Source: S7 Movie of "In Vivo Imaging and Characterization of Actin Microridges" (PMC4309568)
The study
The authors film microridges, the actin-containing ridges that form labyrinth-like patterns on surface epithelial cells, in living zebrafish larvae, and use drugs, mutant proteins and laser methods to ask what they are made of and how they are controlled.

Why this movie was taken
It follows labelled actin within one cell. A 3-day-old larva transiently expresses actin-mEos in epithelial cells (krt4 promoter). mEos switches irreversibly from green to red emission under 405 nm light, applied here for 2 s to a region of the cell (red circle in the caption). Left panel: unconverted (green) actin-mEos, in grey; middle: photoconverted (red) actin-mEos, in grey; right: overlay, unconverted green and converted red. Laser scanning confocal, single plane, before and after conversion; about 21 s apart, for 9 min 42 s. The first frame is before conversion and has no clock; the last reads 00:09:42.288. No scale bar is visible in the first or last frame.

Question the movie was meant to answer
After conversion, where is the converted actin signal over time, inside and outside the converted region, and how does it compare with the unconverted signal?

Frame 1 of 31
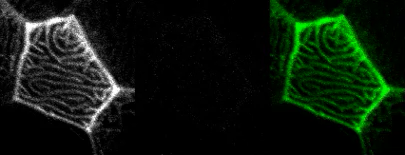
A superficial epithelial cell in the skin of a 3-day-old zebrafish larva is carrying its normal apical relief: actin-filled microridges folded into a labyrinth, enclosed by an actin-rich border where it meets its neighbours. Unconverted actin-mEos marks both, with long, roughly parallel ridges across the middle, a concentric whorl near one corner, and the strongest signal along the junctions and at the vertices. Surrounding cells are dimmer or dark, as expected from mosaic transient expression, so most of the signal can be assigned to this one cell.

In other work, microridges are described as branched-actin structures that probably help hold mucus on the skin. A stable pattern does not mean stable filaments: subunits may be added and lost continually while a ridge keeps its shape, drawing on a diffusible pool of monomer. Ordinary labelling cannot show this. Converting mEos in one region tags the actin there, so its later loss, persistence or appearance in distant ridges will report exchange and diffusion.

The cell is now in its pre-conversion state. The converted channel holds only sparse speckle with no ridge or border pattern, so converted signal that appears later can be attributed almost entirely to the 405 nm pulse.

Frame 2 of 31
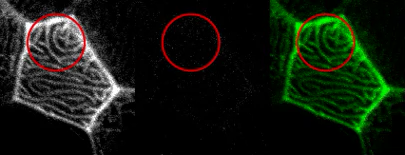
The cell is still in its pre-conversion state. This image is the same scan as the first, slightly brightened and with the target circle added, down to the same speckle in the converted channel. It therefore marks where the 405 nm pulse will fall, but it cannot show whether the ridges were stable or changing before the pulse.

The choice of region matters for what can be learned. It takes in the whorl, the short ridges beside it and a stretch of junctional border, so the pulse should tag microridge actin and cortical border actin together, along with any unpolymerised actin-mEos in the light path. The actin is not evenly spread to begin with: the whorl carries about 1.6 times the unconverted signal of the distant ridges, so even complete mixing would leave more converted actin there. The long ridges across the middle and the far borders of the same cell lie outside the circle. They share its cytoplasm, so they can serve as an internal test: converted actin reaching them later would probably have travelled through a soluble pool and been built into filaments there.

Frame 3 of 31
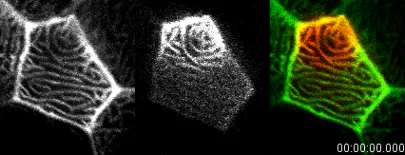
The 405 nm pulse has split the cell's tagged actin into two populations that behave differently. Converted actin-mEos outlines the whorl, the short ridges and the nearby junctional border, reaching slightly past the circle, and ends abruptly, as expected for actin held in filaments. Across the rest of the cell it forms a faint, nearly even haze. Only a weak trace of ridges shows in it, far flatter than the unconverted ridges in the same place.

The haze is probably unpolymerised actin that diffused out during the pulse and first scan. Stray 405 nm light would tend to convert distant ridges in place with full contrast, so it can explain little of the haze. The weak trace could be first incorporation, a little stray conversion, or monomer filling the ridges' volume. The haze stops at the cell's border, although neighbours show unconverted ridges, so the tagged pool appears confined to this cell.

Inside the region, unconverted signal has fallen by roughly half relative to the distant ridges but keeps its layout, so conversion was incomplete and left the ridges visibly intact. Unconverted signal also brightened outside the target and in neighbours, so that rise is probably a changed acquisition setting or a mEos light response rather than new actin.

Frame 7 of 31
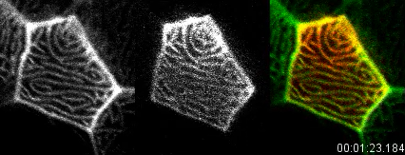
The cell is building converted actin into filaments far from where it was tagged. Within about 20 to 40 s the haze has begun to resolve into the distant junctional borders, most strongly at the far vertex, and by 1 min 23 s converted actin-mEos also faintly traces the long ridges, matching the unconverted pattern. Ridges near to and far from the target sharpen together, so there is no front creeping along them. This favours monomer diffusing through the cytoplasm and being added locally. Borders may appear first because they turn over faster or simply hold more actin.

The reverse flow is visible too. In the whorl and its neighbouring ridges, unconverted actin recovers from about three-quarters of the distant-ridge level to slightly above it, while their converted excess falls from about 3.4-fold to 1.9-fold. Filaments in the target are apparently releasing tagged subunits and taking in untagged ones. Bleaching cannot account for this, because the distant part of the cell gains converted signal over the same scans. The ridge layout hardly changes, so subunits are exchanging within stable ridges. Neighbours expressing actin-mEos still show no converted pattern, which argues against conversion by the imaging light.

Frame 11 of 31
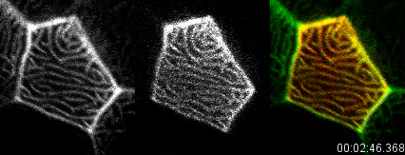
The cell completes most of its actin mixing over these 83 s. Converted actin-mEos in the whorl and nearby short ridges fades, while the long middle ridges and far borders gain a little more and become easier to trace, so the step at the edge of the target softens. Unconverted actin in the whorl returns to its pre-pulse level relative to distant ridges. By 2 min 46 s the balance of converted to unconverted actin is about the same in the target's ridges as in distant ones. This two-way change is what exchange through a shared pool predicts; bleaching alone would not strengthen distant ridges. The whorl still looks brighter in converted actin largely because it held more actin before the pulse.

The target's junctional border stays bright as adjacent ridges dim. It too was richer in actin than the distant borders from the start, and its signal is partly saturated, so its brightness alone does not show slower turnover.

The whorl, border and long ridges keep their layout, with only slight changes at a hooked ridge in the middle of the cell that are too faint to call a reconnection. Neighbours still show no converted pattern.

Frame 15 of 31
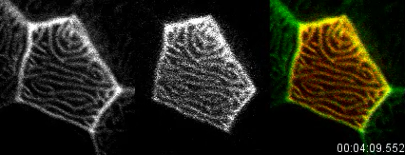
The cell's tagged actin has nearly reached its final distribution, and redistribution is now slow compared with the first minute. Converted actin-mEos in the long middle ridges stands out slightly better from the gaps between them by 4 min 10 s, but its overall level there no longer rises. These small gains vary from scan to scan with noise and focus.

The whorl and its enclosed border remain the brightest converted structures, yet this is not a sign of incomplete mixing in the ridges. The whorl's converted signal is about 1.7 times that of the distant ridges, close to the 1.6-fold excess of actin it held before the pulse. Since the haze crossed the cell almost at once while ridges took a minute or two to equalise, diffusion is unlikely to be limiting; the slow step is probably release of tagged subunits from filaments and their reassembly elsewhere.

The whorl keeps its curved layout while the tip of a hooked ridge in the middle of the cell curls further inward, suggesting local remodelling within a persistent pattern. Converted signal still stops at the cell's borders, with no ridge pattern in the labelled neighbours.

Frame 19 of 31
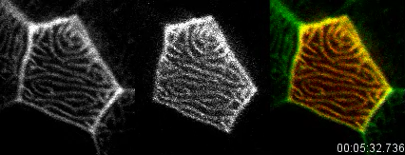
The cell's tagged actin changes little in these 83 s. Converted actin-mEos in the whorl and its enclosed border has dimmed slightly, and the long middle ridges hold their signal and read as clear lines, so the edge of the target is hard to place by ridge pattern alone. The whorl and border still carry more converted signal, but the whorl's excess matches its higher actin content, and unconverted actin is enriched there too. The border's balance of the two forms is also similar to that of other borders of this cell.

This levelling off is what exchange through a shared pool predicts: once tagged and untagged subunits are similarly mixed everywhere, each round of disassembly and reassembly barely changes the local ratio. A small long-lived filament fraction in the border is not excluded, because border signal is partly saturated and includes neighbours' actin. Unconverted signal is meanwhile fading throughout this cell, so bleaching probably adds to the dimming.

The whorl's arcs and the main ridges stay recognisable, with only small shifts in ridge ends and connections, so the pattern is outlasting much of its original tagged material.

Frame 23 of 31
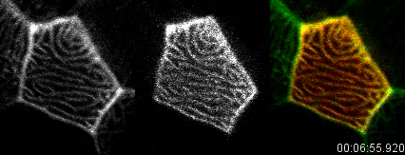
The cell's tagged actin stays close to evenly mixed among its ridges, and little changes over these 83 s. Converted actin-mEos in the whorl is about one and a half times as strong as in the long middle ridges, no more than its pre-pulse excess of actin, and the converted pattern follows the unconverted one across the whole cell. The target's junctional border is still the brightest converted stretch, as expected if it simply holds more actin. The vertex at one end of that border begins to stand out from it in both forms, mainly because the border dims around it, so this is more likely local actin density or focus than retention of tagged subunits.

The ridges are still being reshaped locally: the whorl's inner coil looks less tightly wound, though this may be focus, while its outer arcs and the main middle ridges persist. Because both forms of actin share this layout, old and newly added subunits probably occupy the same remodelling ridges. Labelled neighbours still lack a converted ridge pattern, so the exchanging pool remains within this cell.

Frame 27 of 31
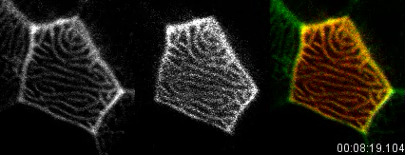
The cell shows no further net redistribution of its tagged actin, and over these 83 s its ridges keep nearly the same mixture of converted and unconverted actin-mEos. The whorl remains modestly brighter than the long middle ridges in both forms, in line with its greater actin content, and the target's junctional border remains the brightest converted stretch. This plateau does not mean exchange has stopped: once tagged and untagged subunits are mixed, continued turnover swaps like for like and becomes invisible to this assay. Both forms dim slightly, consistent with bleaching.

The short ridges beside the whorl meet the junctional border as a distinct comb. They are the same ridges seen there before the pulse, so the comb is not a new growth; the base of one has brightened and the gaps read more clearly, which could be local actin gain or a small focus shift. The whorl's centre still shows nested arcs, so the loosening noted earlier may have been partly focus. The bright vertex persists in both forms, which favours a local actin accumulation over a one-scan focus effect.

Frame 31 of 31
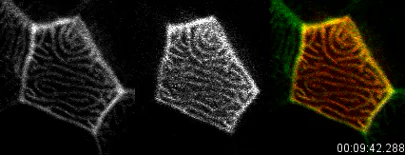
The cell holds its mixed state, with no clear redistribution of tagged actin over these last 83 s. Converted actin-mEos follows the unconverted ridges and borders across the whole cell. The whorl region and its junctional border still carry more of it, but the whorl's 1.6-fold excess over distant ridges is the same as its excess of actin before the pulse, so denser actin in the target explains the ridges without a long-lived filament fraction. A small slow fraction in the border cannot be excluded.

Ridges also persist as structures. The whorl's outer arcs, the comb of short ridges beside it and the long middle ridges remain recognisable, with only small differences in their ends.

Over nearly ten minutes, then, tagged subunits spread from one corner into ridges throughout this cell, but not visibly into labelled neighbours. The simplest reading is that microridges keep their form while their actin is replaced within minutes from a shared cytoplasmic pool. In other work, keratin filaments help microridges hold their form as actin turns over (PMC7535935), which could explain how the pattern outlasts its subunits.

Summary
A superficial skin cell keeps a labyrinth of microridges while exchanging the actin inside them. Before the pulse, unconverted actin-mEos marks ridges and junctional border, with more actin in the whorl than in distant ridges, and the converted channel is nearly empty. At 0:00, just after conversion, the whorl, its neighbouring ridges and the nearby border carry converted actin with a sharp edge, while a nearly even haze fills the rest of the cell, probably unpolymerised actin that has already diffused. Within 20 to 40 s the haze begins to resolve into distant borders, and by 1:23 into faint distant ridges, without a front creeping along them. Converted signal in the whorl fades as unconverted signal recovers there, with a half-time of roughly a minute. By about 2:46 the target's ridges and distant ridges hold a similar mixture, which then changes little to 9:42. The main ridges persist with local changes. The simplest reading is that filaments release subunits into a shared cytoplasmic pool and are rebuilt from it within minutes.

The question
Converted actin begins in ridges and border in and just around the target (frame 3), with haze and only a weak trace of ridges outside. It then appears in distant borders and ridges (frames 4 to 7), nearly stops rising there by about frame 9 to 11, and follows the unconverted pattern across the cell to the end. The converted signal in the target's ridges falls from about 3.4 to 1.4 times that of distant ridges. Over the same time unconverted actin in the target rises from 0.76 times the distant level back to its pre-pulse ratio of about 1.45 (frame 11), so the lasting converted excess there reflects denser actin rather than unfinished mixing. No converted ridge pattern appears in labelled neighbours. Unconverted signal brightens outside the target and in neighbours after the pulse and then fades everywhere, so those overall changes are probably imaging or bleaching effects. The movie answers the location question clearly. It gives only an approximate exchange rate, because bleaching, saturation and display scaling are uncorrected. The study's other conversion movie also shows a converted border patch losing about half its signal within a minute.

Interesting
1. The haze crosses the cell by the first post-pulse scan, while ridges take one to three minutes to equalise. This could mean a large soluble actin pool, making filament turnover the slow step. Moderately sure; stray 405 nm light may add a little. Test with faster imaging, converted free mEos as a diffusion control, and jasplakinolide, which should slow filament release.

2. The distant borders gain converted actin before the ridges do, and the target's border stays brightest. Its high actin content explains most of that brightness, and its mixture ends close to that of other borders, so a long-lived fraction is possible but not shown. Low confidence, given saturation and neighbours' actin at shared borders. Test by converting border and ridge separately and fitting bleach-corrected converted-to-total ratios.

3. Some ridge tips and the whorl's inner coil change while the main layout lasts, including a comb of short ridges present from the start. Subunit exchange and pattern remodelling may therefore be controlled separately; in other work keratins stabilise ridge form (PMC7535935) and moving actin clusters accompany local rearrangement (PMC10238495). Moderately sure of change, less of its cause, because a single plane can shift focus. Test with z-stacks and ridge tracking under Arp2/3 or myosin II inhibition, measuring exchange in the same cells.

